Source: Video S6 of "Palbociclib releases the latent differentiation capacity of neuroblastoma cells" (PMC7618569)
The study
The authors treat human neuroblastoma cell lines with palbociclib (PB), an inhibitor of the cell-cycle kinases CDK4 and CDK6, alone or together with all-trans retinoic acid (RA), a drug already used in neuroblastoma maintenance therapy. They examine the cells' proliferation, shape, gene expression and chromatin.

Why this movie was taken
It compares the single drugs and their combination in SH-SY5Y, an adrenergic-type line without MYCN amplification. Four panels show separate wells: DMSO, the vehicle control (top left), PB (top right), RA (bottom left) and PB+RA (bottom right). Doses in the study are 1 µM PB and 10 µM RA. The images are label-free, transmitted-light, greyscale views from an Incucyte live-cell imager; there is no fluorescent marker. The methods give one image every 6 h over 5 days of treatment; the printed clock runs from 0 to 4 days 18 h. Each panel has a scale bar, but its value is hard to read. The video was stabilised by software.

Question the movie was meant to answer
How do the number, shape and survival of the cells change over days in each condition, and do the four conditions differ?

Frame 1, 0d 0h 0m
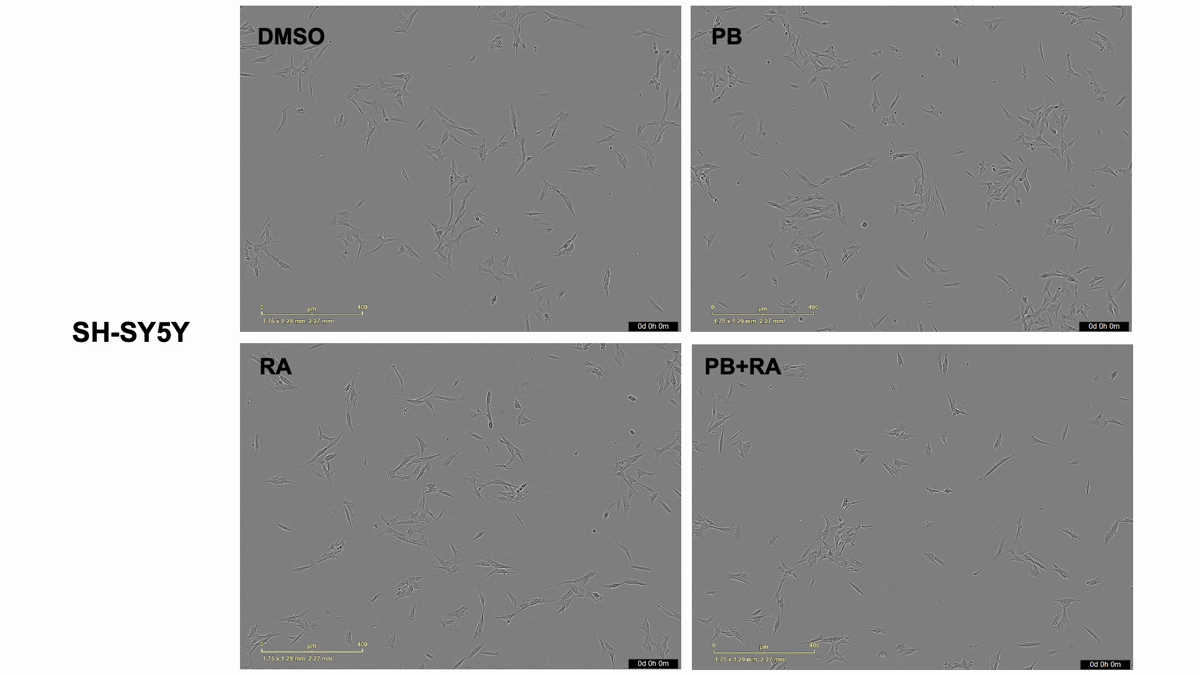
SH-SY5Y cells are neuroblastoma cells stalled at an immature stage of the sympathetic neuron lineage: they keep an adrenergic identity and short neurite-like processes, yet go on dividing. From other work, cyclin D with CDK4/6 drives this cycling by phosphorylating RB, which frees E2F to switch on S-phase genes. Palbociclib should hold cells with intact RB in G1. Retinoic acid works through RAR/RXR nuclear receptors, changing transcription and chromatin and pushing such cells toward neurite growth and slower division. The experiment asks whether blocking the cycle and supplying a differentiation signal together do more than either alone.

At time zero the cells in all four wells look alike: attached, spread, spindle-shaped or triangular, with short tapering processes, single or in loose clusters with most of the surface bare. The close-up of the RA well shows this same undifferentiated-looking shape, with no long neurite network, as expected before a transcriptional drug has had time to act. A few compact, rounded cells could be mitotic, poorly attached or dying; one still image cannot tell. The PB field starts somewhat more crowded and the PB+RA field sparser, so growth must be judged against each well's own start.

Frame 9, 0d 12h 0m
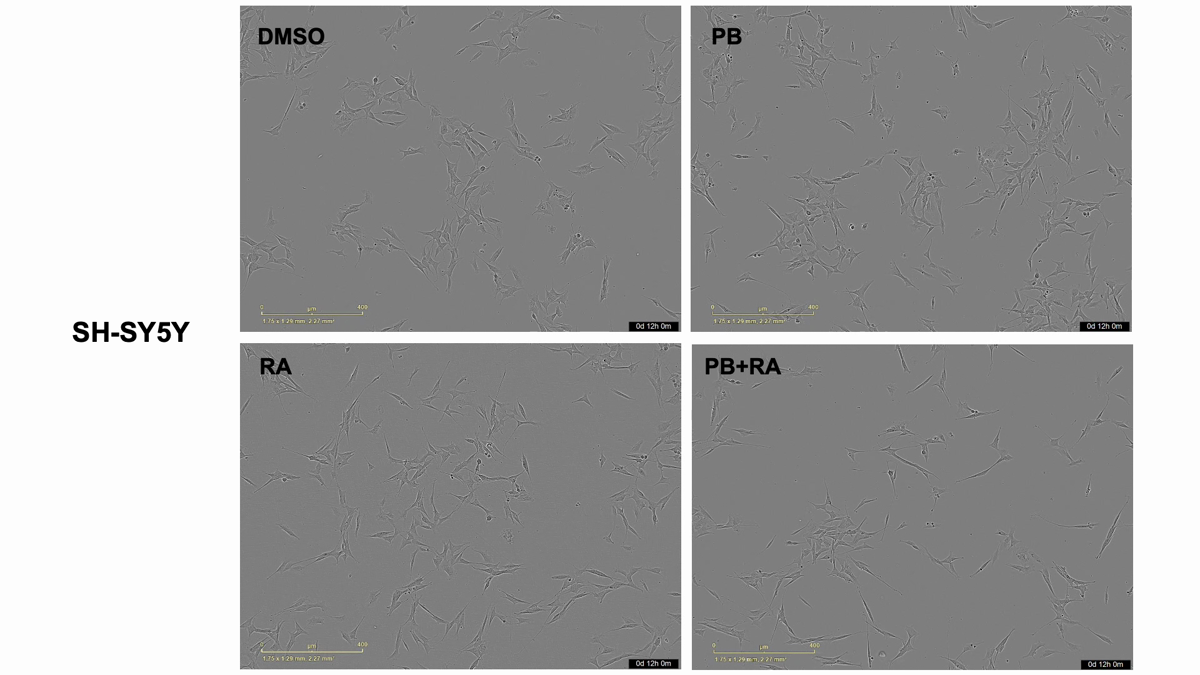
The cells in all four wells are crawling and spreading, and every well gains: the surface they cover rises by roughly a quarter in DMSO, PB and PB+RA and by over a third in RA. Cells shift position, regroup and re-form contacts between time points, so the starting clusters loosen or merge. Some division probably contributes, but spreading and migration into the field would look similar.

A modest early gain under PB, alone or with RA, would not mean that CDK4/6 inhibition has failed: cells already past the G1 restriction point no longer need CDK4/6 and can finish S phase and mitosis. Small rounded cells, some paired, appear in every well; they could be dividing or dying, and 6-h sampling cannot separate these.

RA cells remain spindle-shaped or multipolar, with only a few thin extensions. PB+RA cells show the first hint of outgrowth: several are long and slender, and one right of centre extends a single tapering process whose tip lies about 150 µm from the cell body at 6 h and 230 µm at 12 h. This sparse well gives cells room to stretch, but steady lengthening from one body looks like process growth.

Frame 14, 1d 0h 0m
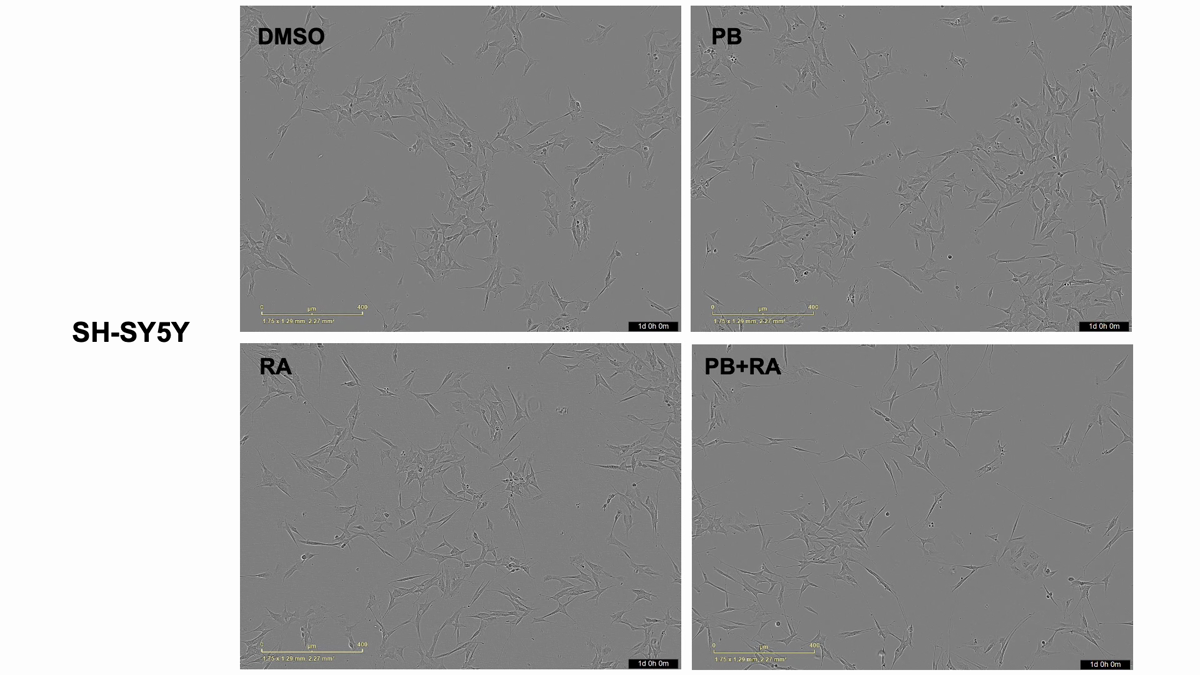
At one day the cells in all four wells are motile, well attached and covering clearly more surface: since the start, cover is up by nearly half or more in DMSO, PB and PB+RA and by about 70% in RA. In DMSO, cells join into longer chains and looser networks around bare patches. In PB, a compact mid-field group loosens and its cells spread towards the crowded neighbouring area, so palbociclib has not stopped crawling or adhesion, as expected of a drug aimed at the G1 cycle engine.

That inhibited wells keep pace with DMSO shows that arrest is not yet visible in cover. In other work 1 µM palbociclib arrests neuroblastoma cells in G1 within 24 h (PMC4518532), so cells past the restriction point are probably finishing division while others spread.

PB+RA cells now carry fine, long processes in several places. The cell followed right of centre has carried on extending, its tip now about 400 µm from the body, roughly 14 µm per hour over the last twelve hours. This is neurite-like growth, although some PB cells also have long extensions. Rounded cells remain few, so no well shows widespread death.

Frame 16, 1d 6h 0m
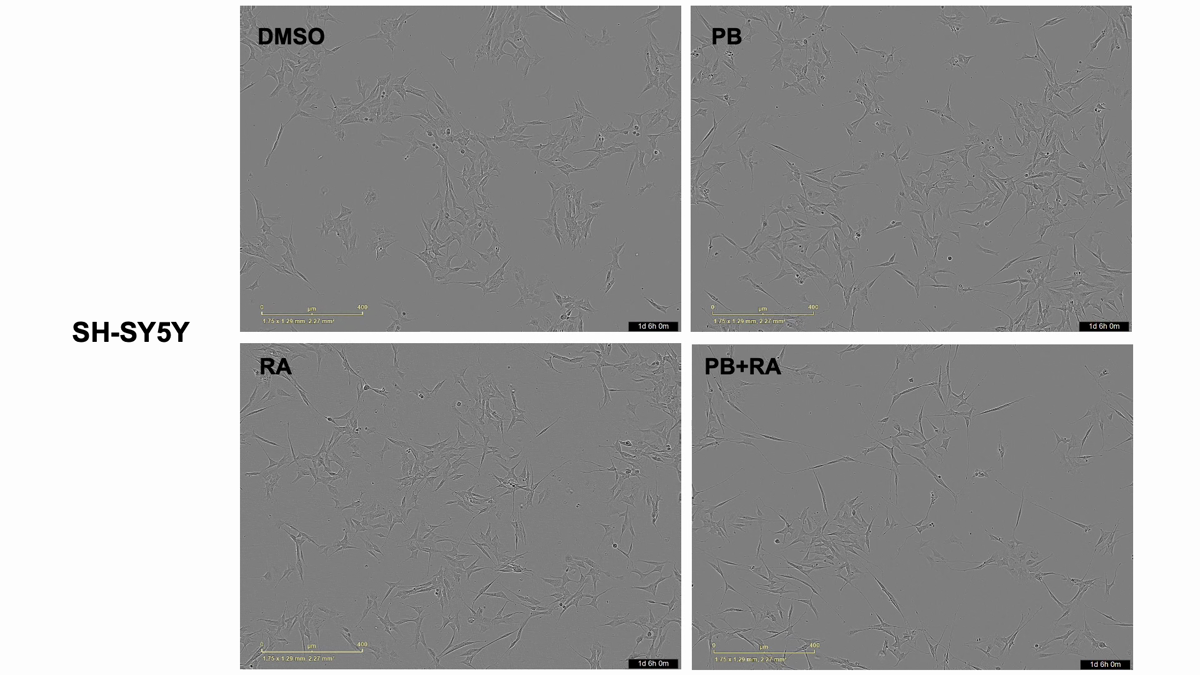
The cells continue to crawl and regroup, and all four wells gain about a tenth in cover over these six hours, PB and PB+RA as much as DMSO. Arrest under palbociclib is therefore still not visible, and spreading may account for much of the inhibited wells' gain.

In RA, the tight central clump that held several compact, bright cells at 24 h has loosened, and spindle-shaped cells with thin processes now fan out around a smaller core. That needs active adhesion and cytoskeletal remodelling. It does not by itself show differentiation, because most neighbours are still short spindles or triangles.

In DMSO, several rounded cells now sit along the central chain. Rounding is expected in a cycling, untreated population as cells enter mitosis, but dying cells look similar and no daughter pairs can be followed here. PB cells stay spread and attached.

PB+RA remains the sparsest well, but its cells stand out by fine processes crossing bare space; the one right of centre holds its length of about 400 µm, so it is not a momentary stretch. Low density may help, yet persistence favours process growth. A few pale, flat cells also lie right of centre.

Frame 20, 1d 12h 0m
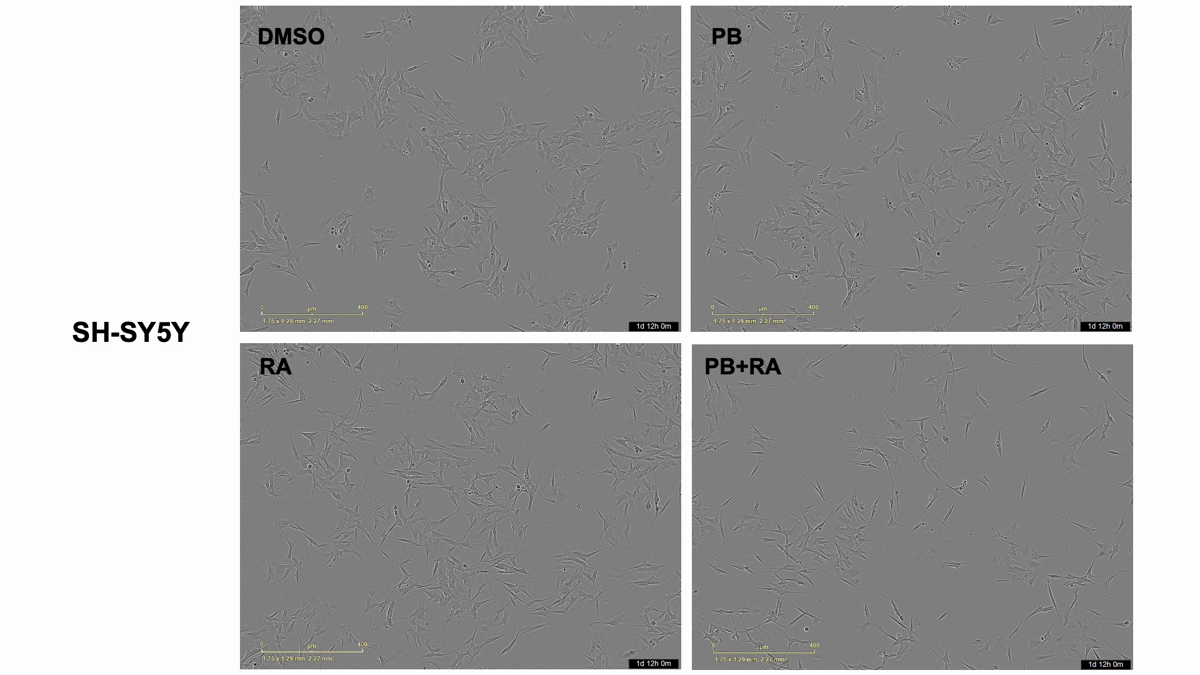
The cells are still remodelling their contacts, and the wells begin to differ in how fast they fill space. DMSO cells gain about a sixth in cover and RA cells about a tenth, while PB cells gain only about 5% and PB+RA cells somewhat more. Slower gain under PB is what early G1 arrest would produce, but one interval cannot establish it.

DMSO cells remain sociable: the central chain and its neighbouring clumps look fuller, and a small island towards the lower left now carries several rounded cells. Continued cycling would produce this, although aggregation could too.

In RA, the group at the right edge, which held compact cells six hours earlier, now contains long spindles lying side by side. This could be early RAR-driven cytoskeletal change, but most RA cells are still short spindles or multipolar, and crowded motile cells also align.

PB cells stay spread. PB+RA cells are more elaborate, with long fine processes running between well-separated bodies; the one right of centre still spans nearly 400 µm and now reaches a neighbour. Combined arrest and RAR signalling may favour such outgrowth, while neither inhibited well shows obvious loss.

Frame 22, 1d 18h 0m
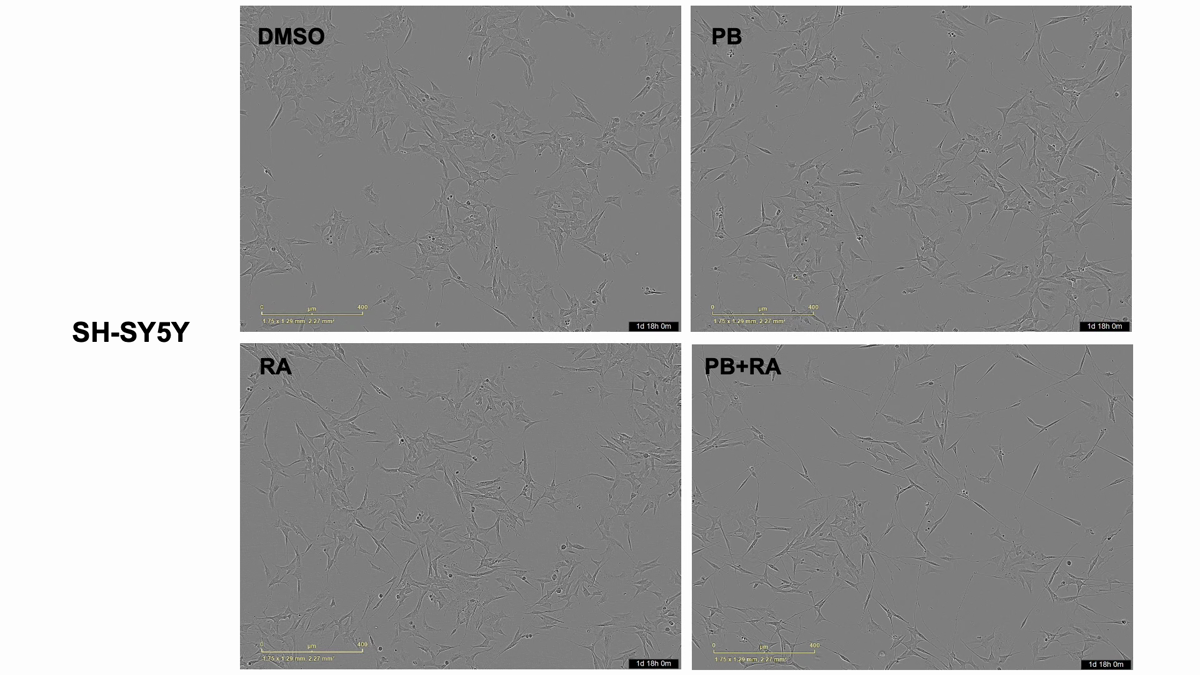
The cells keep migrating and reshaping, and cover gains are small everywhere: DMSO adds about 8%, PB+RA about 5%, while RA and PB barely change. RA cells regroup most visibly: part of the central cluster opens into curved strands around bare patches, and a chain of slender cells now trails from the upper left corner. Such strands need cells to hold on to neighbours while pulling apart. Several compact, rounded cells sit among the spread cells in the lower half of this well; they may be entering mitosis, but detachment or death would look the same.

Long processes are not specific to any drug: a DMSO cell at the lower edge bears a thin extension, with body and process spanning roughly 200 µm, and some PB cells have long ones too. They are, however, most conspicuous in PB+RA, where cells across the field trail fine, straight or branched processes. The one right of centre still spans nearly 400 µm, some eighteen hours after reaching that length, so it is more lasting than a stretched contact.

PB cells remain spread or spindle-shaped, with a few compact cells in the upper right group. Neither inhibited well shows mass loss, which fits slowed cycling without widespread killing.

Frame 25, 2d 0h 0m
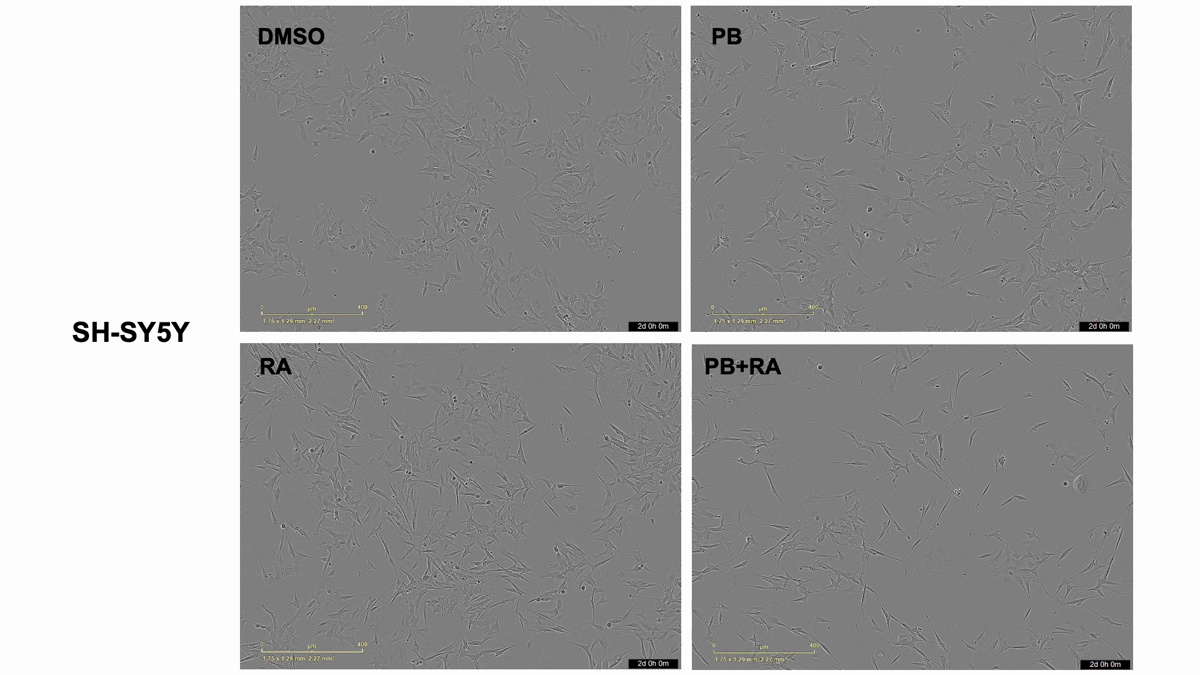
The wells are beginning to separate by whether CDK4/6 is blocked. RA cells gain about 15% in cover and DMSO cells about 8% over these six hours, while PB and PB+RA cells mostly rearrange. In DMSO, cells fill much of the gap between the upper group and the clump right of centre, making a more continuous sheet. In RA, the central and right-hand groups thicken, and scattered rounded cells include a few close pairs that could be new daughters. Continued division probably drives both gains, although spreading and migration contribute and dying cells can also round up.

If so, RA alone has not stopped the cycle by two days. That is plausible, because its receptors act through transcription and usually slow these cells gradually, whereas palbociclib blocks the kinases directly. RA cells include many slender spindles, one with a long process crossing bare space, but multipolar neighbours remain.

PB+RA cells still carry fine processes over much of the field, although the very long one right of centre has gone; outgrowth here can be undone. PB and PB+RA cells stay attached without widespread loss, which favours arrest over killing.

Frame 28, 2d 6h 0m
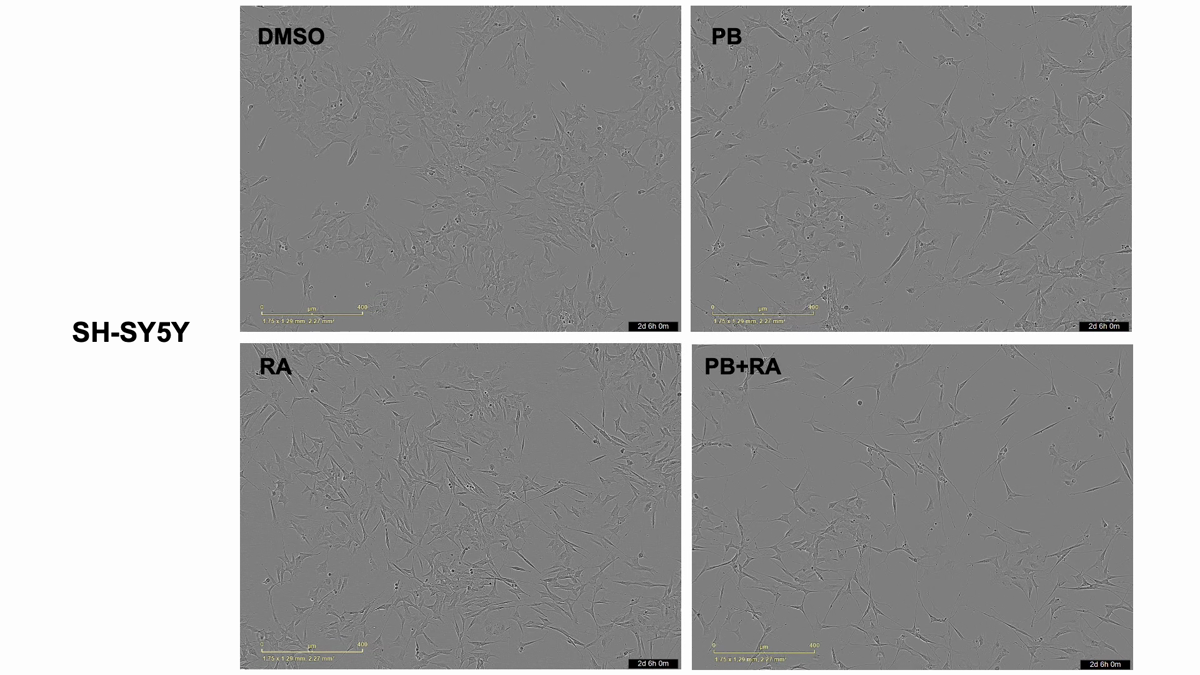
The growth difference between wells with and without CDK4/6 inhibition widens: DMSO and RA cells each gain about a tenth in cover in six hours, while PB and PB+RA cells gain almost nothing. DMSO cells keep closing gaps, and the central sheet now continues into the lower part of the well. RA cells regroup, with spindles loosening from the lower cluster and small groups of rounded cells among them. Some may be mitotic or newly divided, which would fit continued cycling under RA, but none can be followed through division.

PB cells show more compact, rounded bodies in their clumps, especially in the left-centre and upper right groups. These may be late divisions, reduced adhesion or scattered death, so arrest without any toxicity should be held loosely. Most PB cells remain spread.

PB+RA cells stay sparse and attached. Fine, long processes cross much of the bare space between them, and several cells at lower left are branched and not simply slender. Sparse surroundings rule out crowding as the cause; process growth or stretching between contacts remains possible.

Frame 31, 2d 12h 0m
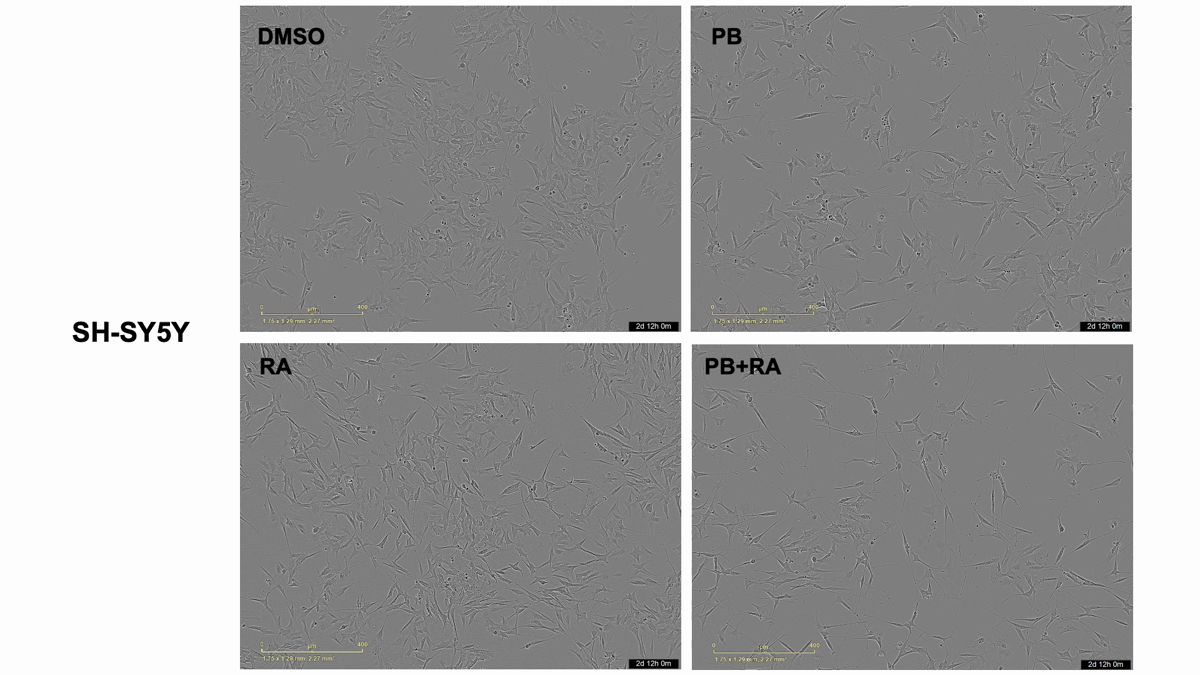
The cells left free to cycle keep packing together, while those under CDK4/6 inhibition mostly redistribute. DMSO cells thicken their central sheet, and in its lower right part neighbouring spindles lie side by side. Crowded, motile cells often align by steric contact, so drug-free cells can become elongated and ordered too. Rounded cells, some in close pairs, are scattered through the sheet and its right-hand margin; some are probably mitotic or newly divided, but death remains possible.

RA cells stay dense and form longer streams, most clearly at upper left and along the right side. RAR-driven cytoskeletal change may contribute, but the alignment in DMSO means that streams alone cannot show differentiation.

PB cells spread out from the crowded lower right band with no clear net gain, and compact bodies persist in their clumps, so limited death is still not excluded. PB+RA cells remain sparse and attached; several near the top centre have three or more thin arms, which keeps early process growth possible but unproven.

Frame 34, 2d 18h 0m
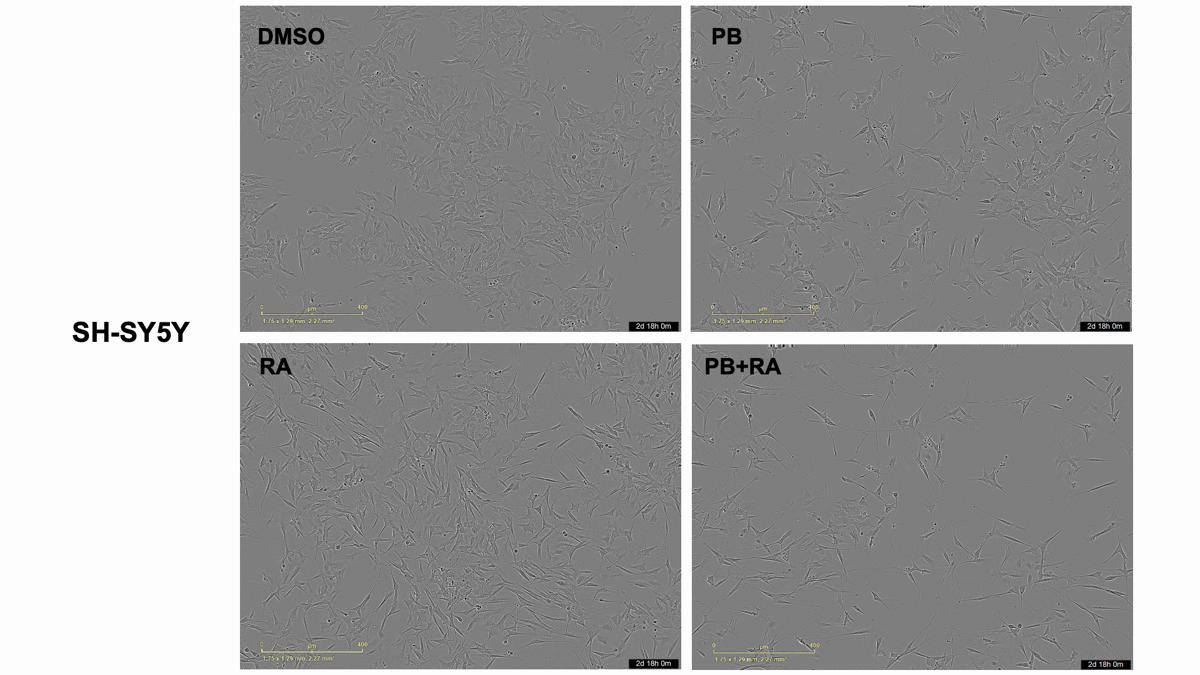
RA cells are polarising and aligning: around the dense centre, and in the streams at upper left and lower right, more of them are now long, narrow spindles lying side by side. A branched, interconnected group right of centre has largely resolved into separate spindles. Elongation may reflect RAR-driven cytoskeletal change, but crowding would also align motile cells, and multipolar neighbours remain. Close rounded pairs keep continued division under RA possible; both RA and DMSO cells have now a little more than tripled the surface they covered at the start.

DMSO cells extend their sheet further into the lower gaps, where they lie flatter and less distinct than RA spindles, so the two crowded wells may be starting to differ in shape.

PB cells still show no clear net gain. The left-centre clump has spread, while compact bodies now sit in a group at the lower edge, so limited death remains possible.

PB+RA cells keep a branched, neurite-like shape: at upper left and top centre several bear two to four thin arms, some over 100 µm long, and in the upper right part one cell extends a single process of roughly 200 µm. A granular, bright-edged clump near the top centre probably contains dying or poorly attached cells. Nearby cells stay spread, without obvious mass loss.

